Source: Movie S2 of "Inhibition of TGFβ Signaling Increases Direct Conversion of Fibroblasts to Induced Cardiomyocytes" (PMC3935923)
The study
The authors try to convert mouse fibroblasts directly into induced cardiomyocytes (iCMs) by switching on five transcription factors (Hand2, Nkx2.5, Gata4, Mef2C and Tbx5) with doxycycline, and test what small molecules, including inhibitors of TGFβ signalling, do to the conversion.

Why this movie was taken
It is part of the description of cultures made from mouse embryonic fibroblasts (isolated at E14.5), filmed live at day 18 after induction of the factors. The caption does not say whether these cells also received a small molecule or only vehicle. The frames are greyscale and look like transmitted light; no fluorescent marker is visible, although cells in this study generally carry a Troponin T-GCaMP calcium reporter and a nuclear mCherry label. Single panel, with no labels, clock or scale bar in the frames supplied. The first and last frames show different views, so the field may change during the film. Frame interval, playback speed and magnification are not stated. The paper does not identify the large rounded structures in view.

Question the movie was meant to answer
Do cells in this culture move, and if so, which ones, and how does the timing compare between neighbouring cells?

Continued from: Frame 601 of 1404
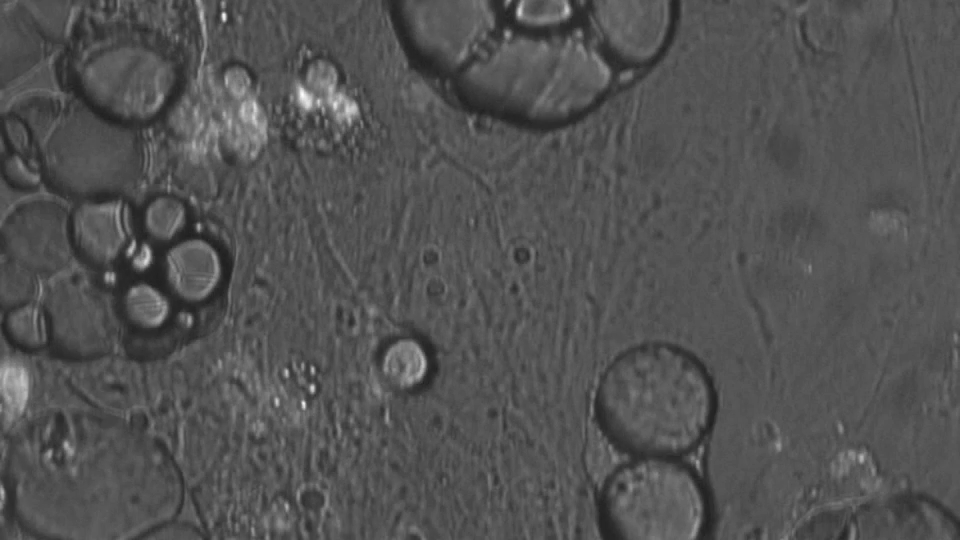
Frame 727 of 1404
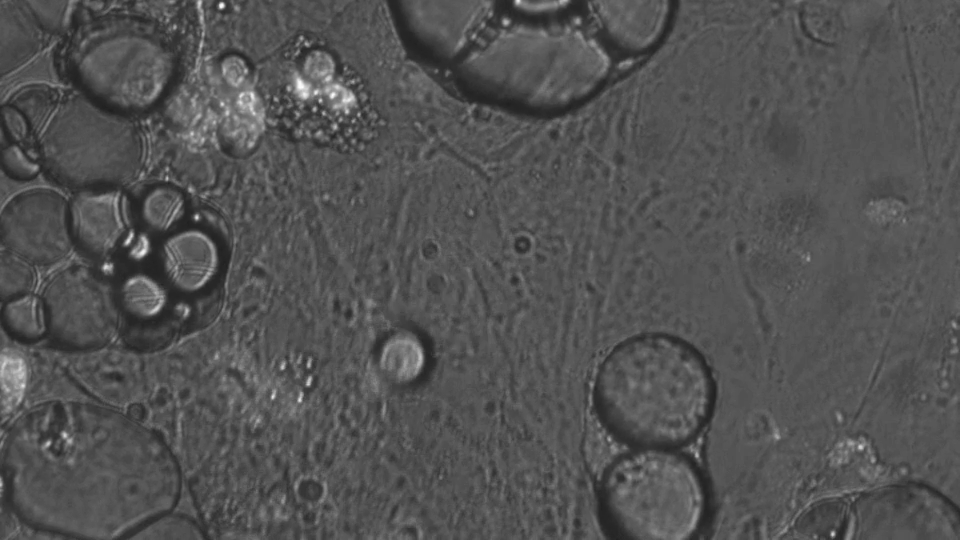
Two places in the culture now contract, and their timing differs. The first group, around the spread patch, beats at about frames 622, 649, 673 and 700, every 24 to 27 frames. Each beat draws the multi-compartment body and the small refractile sphere together from opposite sides, shortening the distance between them by about 2 per cent, and moves the vacuole-filled cluster and the upper granular sphere only slightly.

The second place is the group of rounded bodies at the far side, beyond the paired granular spheres. It stays still during the pulls at 622 and 649, then jerks at about 667, one image before the first group contracts, and again at about 700, together with it. A passive tug would have appeared with every beat, so this is probably a separate contractile cell or group that fires less often. Two near-coincidences cannot show whether it is coupled.

The vacuole-filled cluster shows straight lines meeting in a three-way junction across its largest bright disc, so its discs may be windows through stacked, wall-sharing compartments, as in a foam. The smearing at the very end is the stage starting to move.

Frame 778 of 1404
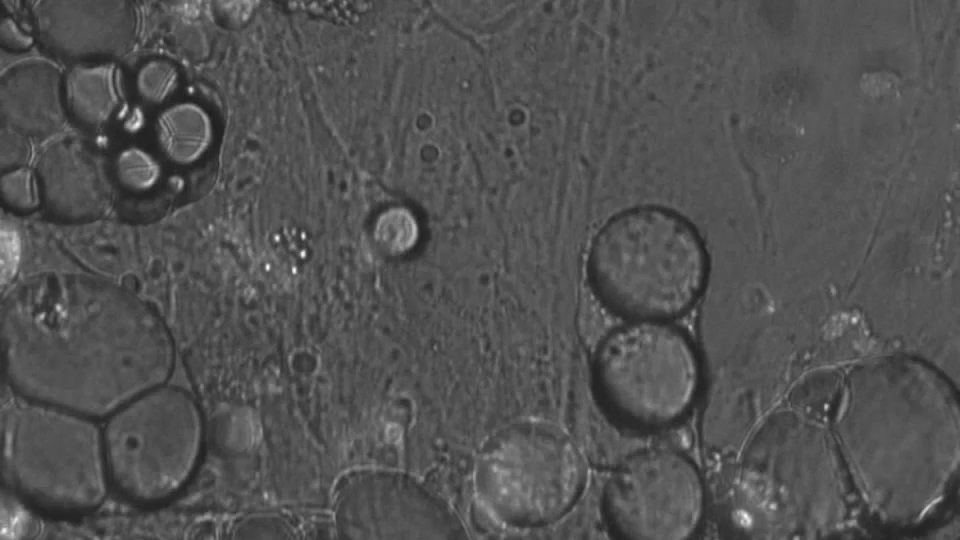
The first contractile group keeps beating while the stage moves the culture along the same axis, slowing partway. Measured against the upper granular sphere, the small refractile sphere jumps toward the spread patch at about frames 733 and 757 and slips back after each. That is again about 24 frames apart, so the rhythm seems undisturbed by the move. The droplets at the far side probably shift at both moments in the opposite direction, as if the second group fired with the first, but streaking makes that less certain.

The paired granular spheres now prove to be at least a chain of three, with the thin envelope running alongside, which makes my "pair" incomplete. They are probably swollen cells or compartments held in a row by a shared membrane or matrix sheath.

Nearby, three large compartments meet at a Y-shaped junction with nearly straight walls. Such walls form when fluid pressures are similar and tension balances at the junction, a static, foam-like build. These bodies are probably loads on the layer and not its motors.

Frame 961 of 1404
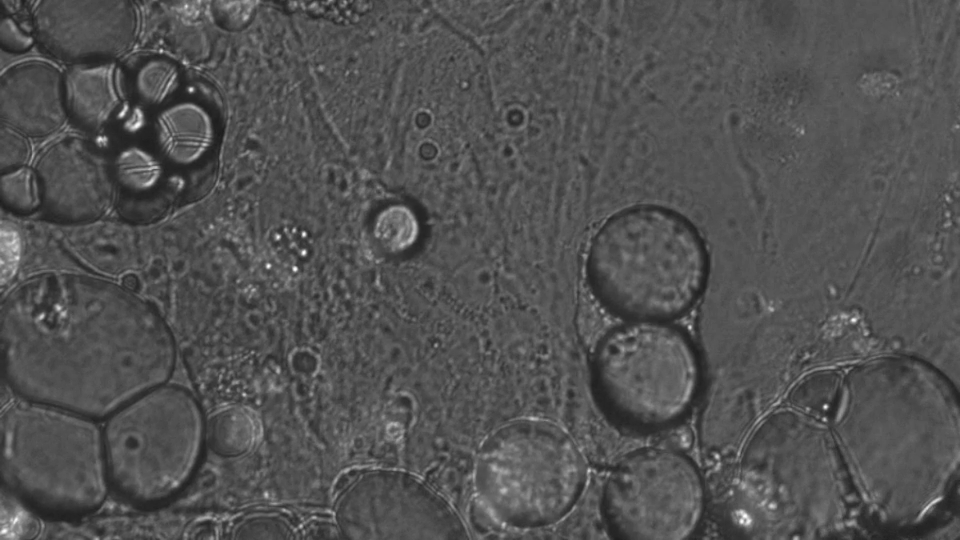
A long settled view lets the two contractile groups be compared, and they do not keep the same rhythm. The first group pulls the small refractile sphere and the droplets beside it toward the spread patch at about frames 784, 805, 829, 856, 895, 922 and 946, roughly every 21 to 39 frames. The second group, between the chain's third sphere and the partitioned body beside it, fires only at about 823, 856 and 940. Each time those two bodies draw together, shortening their distance by about 1.5 per cent. At 805, 895 and 922 the first group beats alone.

When the second group does fire, it starts in the same image as the first or one image earlier. That could mean occasional conduction between them, but three events are too few to exclude chance. A strict one-to-one coupling is ruled out.

The three-compartment body, the vacuole-filled cluster and the chain's first sphere barely move, so much of the field is not contracting. The bright droplets keep their pattern while being carried, so they are probably held in a cell. The small granules in rows beside the three-compartment body could be lipid or vesicles; they are not evidence of sarcomeres.

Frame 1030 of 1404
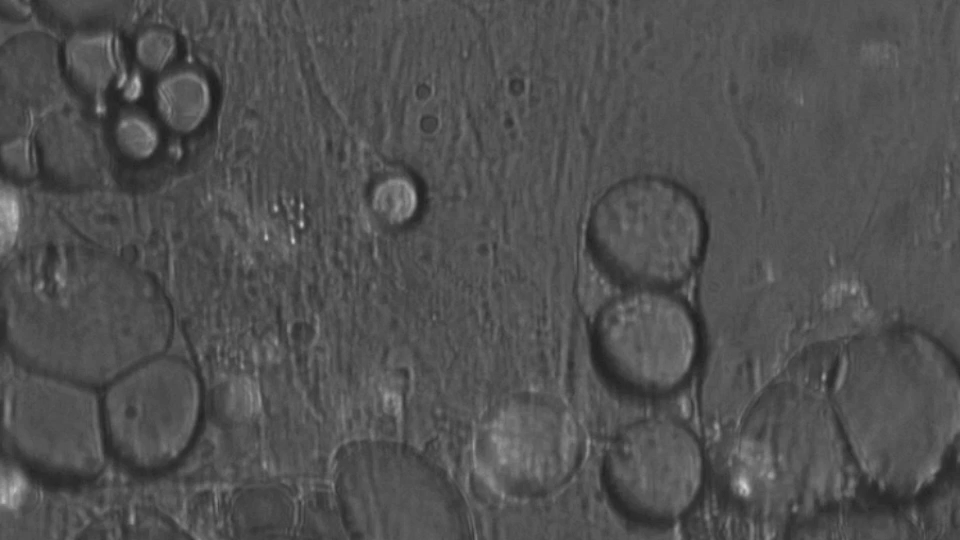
The first contractile group beats at about frames 979 and 1006, pulling the small refractile sphere and its neighbouring droplets toward the spread patch, and relaxes after each. The second group stays quiet through the first of these, then appears to fire at about frame 1018, one or two images after the first group's second beat: the partitioned body and the chain's third sphere move toward each other. The stage has already begun to creep by then, but a moving stage would shift both the same way. In the previous stretch the second group started with the first or ahead of it, so this order adds to the evidence that the two have no fixed lag.

The stage then carries the whole culture along the same axis, slowly at first and faster later, with the chain and the far-side debris travelling about equally far.

The chain's third sphere is now exposed almost to its full outline, with its neighbours still in line. The row therefore probably remains bound by the thin envelope or shared adhesions, as compartments or swollen cells carried by the beating layer. More large, wall-sharing compartments are entering beyond it, but too blurred to judge.

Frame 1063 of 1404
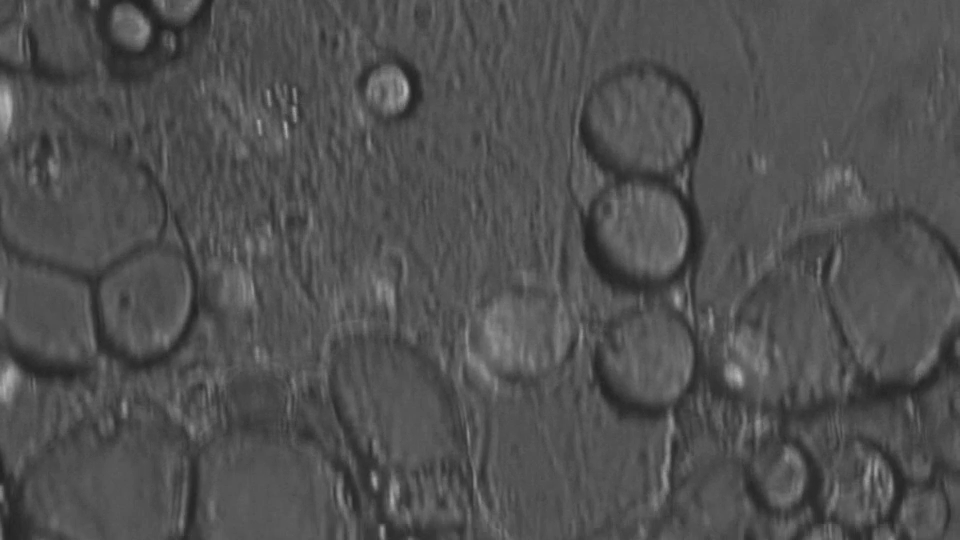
The first contractile group probably beats once while the stage carries the culture on. Measured against the chain's first sphere, the small refractile sphere jumps toward the spread patch at about frame 1039 and then slips back slowly until frame 1063. That slow release is longer than most, as if the next beat were late. Streaking makes smaller movements, including any by the second group, hard to read here. The three-compartment body, the chain and the partitioned body otherwise travel almost equally far with the stage.

The chain's third sphere is now fully exposed with no fourth behind it, so the row probably ends at three. A bright, thin edge continues past it around a smooth area, which could be the shared envelope or the margin of a large, flattened compartment.

Newly visible neighbours include two large compartments divided by a nearly straight wall, a tapering one with refractile material at its narrow end, and a group of smaller spheres. Vacuolation, cyst formation or fat storage therefore looks widespread here, perhaps from stress or degeneration, though the cause is unknown. The newcomers have not been still long enough to judge for beating.

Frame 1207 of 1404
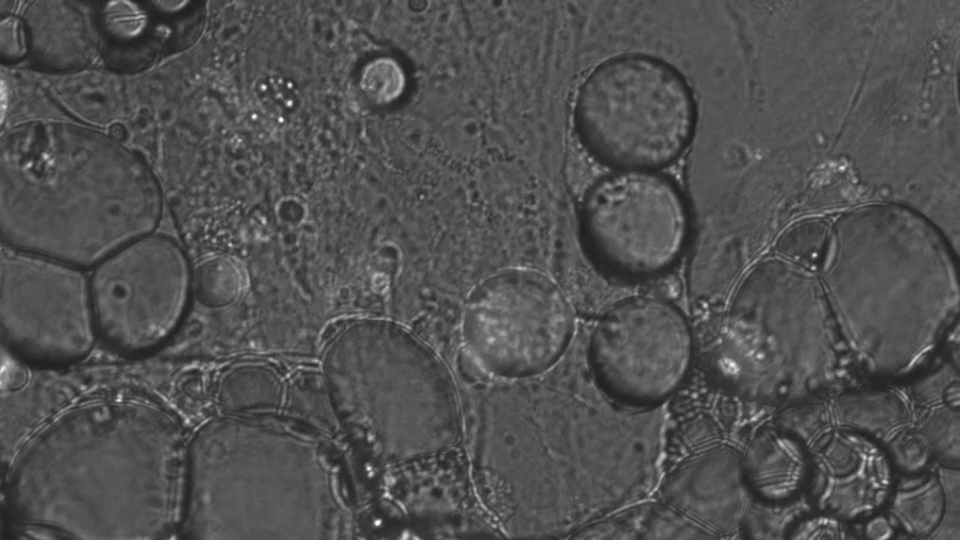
Both contractile groups beat in this long settled view, clearly out of step. The first draws the small refractile sphere toward the spread patch at about frames 1078, 1102, 1150 and 1180, with a second push at about 1111. The second, centred beside the chain's third sphere and the partitioned body, contracts at about 1111 and 1168, bringing those two bodies 1.5 to 2 per cent closer. At 1102 and 1150 the first group shortens while the partitioned body stays still. At 1168 the second shortens while the first is relaxing. A single pull spread through the sheet could not do that, so these are two separate units without tight coupling.

The third sphere is tugged by both, toward the patch at one moment and toward the partitioned body at another, so it sits where their reach overlaps. A shared mechanical load does not force a shared rhythm. At the end everything slides sideways by a similar amount, which is the stage.

The partitioned body has a small wedge-shaped compartment where its dividing wall meets the outer edge, with many tiny vesicles beneath. None visibly merges or bursts under the repeated tugging. A short, thin bridge also appears to join the chain's third sphere to the granular sphere beside it.

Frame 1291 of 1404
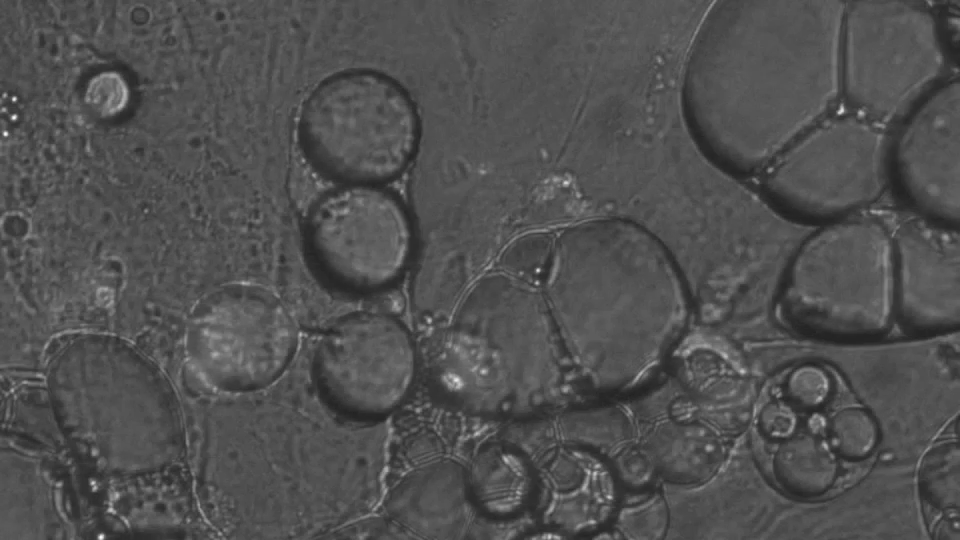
The contractile layer continues to beat around and between two stage steps. At about frame 1213 the small refractile sphere is pulled toward the first group's patch, and one image later, before the main move, the partitioned body and the chain's third sphere draw together as the second group fires. The stage then carries the culture sideways, at right angles to the recent moves. In the short rest between its steps the small sphere relaxes and is pulled in again at about frame 1273, this time with little response from the second group. Other beats may be hidden by streaking.

The thin bridge from the chain's third sphere to the granular sphere survives both the move and these tugs, which supports a real attachment.

Newly exposed neighbours help explain the foam-like forms. In one group, a thin envelope holds several separate spheres, still round, whereas a larger body beyond is divided by nearly straight walls meeting at a Y-junction. Fluid-filled or fatty compartments probably stay round while they have room and flatten where they press together. Small granules line that junction, perhaps cytoplasm or vesicles squeezed into the seams. The newcomers have rested too briefly to judge for beating.

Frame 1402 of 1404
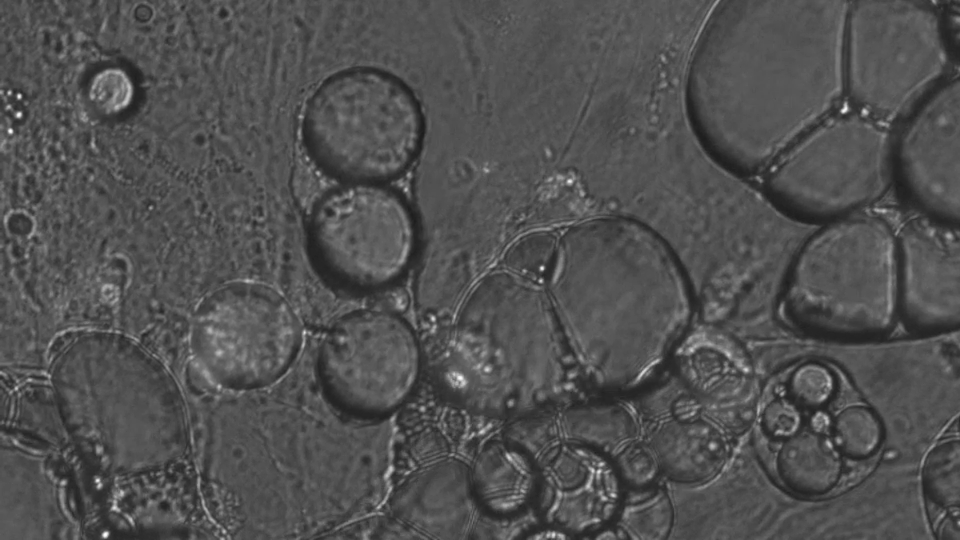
The two groups beat on to the end, each at its own pace. The first pulls the small refractile sphere at about frames 1297, 1324 to 1330, 1357 and 1390, about every 30 frames. The second fires at about 1318 and 1363, roughly 45 frames apart, and now shows its full reach: the partitioned body, the envelope-bound spheres and the large Y-junction body are all drawn toward the cells beside the chain's third sphere, while the third sphere moves to meet them. The upper two chain spheres scarcely follow.

The order changes from beat to beat. At 1318 to 1324 the second group contracts before the first reaches its peak at 1330; at 1357 the first starts ahead of the second; at 1390 the first contracts while the second is relaxing. The two therefore run without a fixed lag, as weakly coupled or uncoupled cells would. The slight shift of the whole field at about the same time as that last pull is the stage.

The bridge beside the third sphere is stretched very slightly as that sphere is pulled away, and it holds. The enclosed spheres keep their arrangement while being carried, so they are probably confined passengers, as vacuoles, cysts or lipid. The motors are thin spread cells that this unlabelled view cannot outline.

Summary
This culture beats. Thin, spread cells, almost invisible in transmitted light, shorten abruptly and relax more slowly, and they tug large rounded bodies that ride on the layer as passive loads. Each pull is small, about one hundredth of the large multi-compartment body's width, but it converges on one place, fades with distance and repeats throughout the film. The first group lies in a spread patch by the forked process, between the large body and the granule-fringed clump. It beats from the first frames to the last. From about frame 667 a second group, beside the chain's third sphere and the partitioned body, is seen to beat less often.

The large common shifts (247–274, about 343–445, 535–550, 586–598, 720–780, 1010–1078 and 1207–1297, some with short rests) are the stage, which carries everything equally. Beating continues between and during several of them. In other work, embryonic fibroblasts given four of these factors plus a TGFβ pathway inhibitor beat by day 11, and induced cells carry connexin-43 at their edges (PMC4579788). This film does not say whether an inhibitor was present.

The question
Yes, some cells move. Two groups contract; much of the field, including the thin-walled group, the three-compartment body and the far-side debris, is only tugged slightly or not at all. Within the first group, the structures on all sides move within one image, so its cells act as a unit. Its beats come every 24–27 frames early on, 18–21 frames later in the first view, and roughly every 20–40 frames afterwards. The second group fires at longer, uneven gaps, about 33–85 frames.

Between groups there is no fixed lag. The second starts one image before the first (667, 823, 940), with it (700, 856) or after it (1363), and fires while the first is relaxing (1168). The first often beats alone (895, 922, 1102, 1150). One-to-one coupling is ruled out; occasional conduction is possible, but the near-coincidences are not more frequent than chance could give. The picture changes only about once every six frames, so shorter delays cannot be resolved, and without a known frame interval no rate per minute can be given. Transmitted light cannot prove that the shortening cells express cardiac proteins.

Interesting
First, two rhythms share one sheet (frames 1102–1180, 1318–1390). Both groups pull on the chain's third sphere, yet that shared load does not lock them together. Calcium imaging of both groups, connexin-43 staining, a gap-junction blocker and a laser cut between them would show whether electrical or mechanical links matter. I am confident of the separate timing and unsure of its cause.

Second, the granule-fringed clump slips sideways one image before several of the first group's early beats (frames 13, 40, 64, 91). A cell near it may fire first, or a local attachment may be pulled in an unusual direction. Faster imaging of the calcium reporter could find the starting site. Low confidence.

Third, the foam-like bodies, with straight walls meeting at Y-junctions (frames 961, 1402), do not shorten themselves. In the authors' day-11 companion film the green-reporter signal lies in a flat, spread cell while the large round bodies beside it stay dark, which fits that division of labour. The bodies could be vacuoles, cysts or fat: mouse embryonic fibroblasts can become lipid-storing adipocytes under inducing conditions (PMC7757854). Neutral-lipid and membrane dyes, with uninduced controls, would decide.

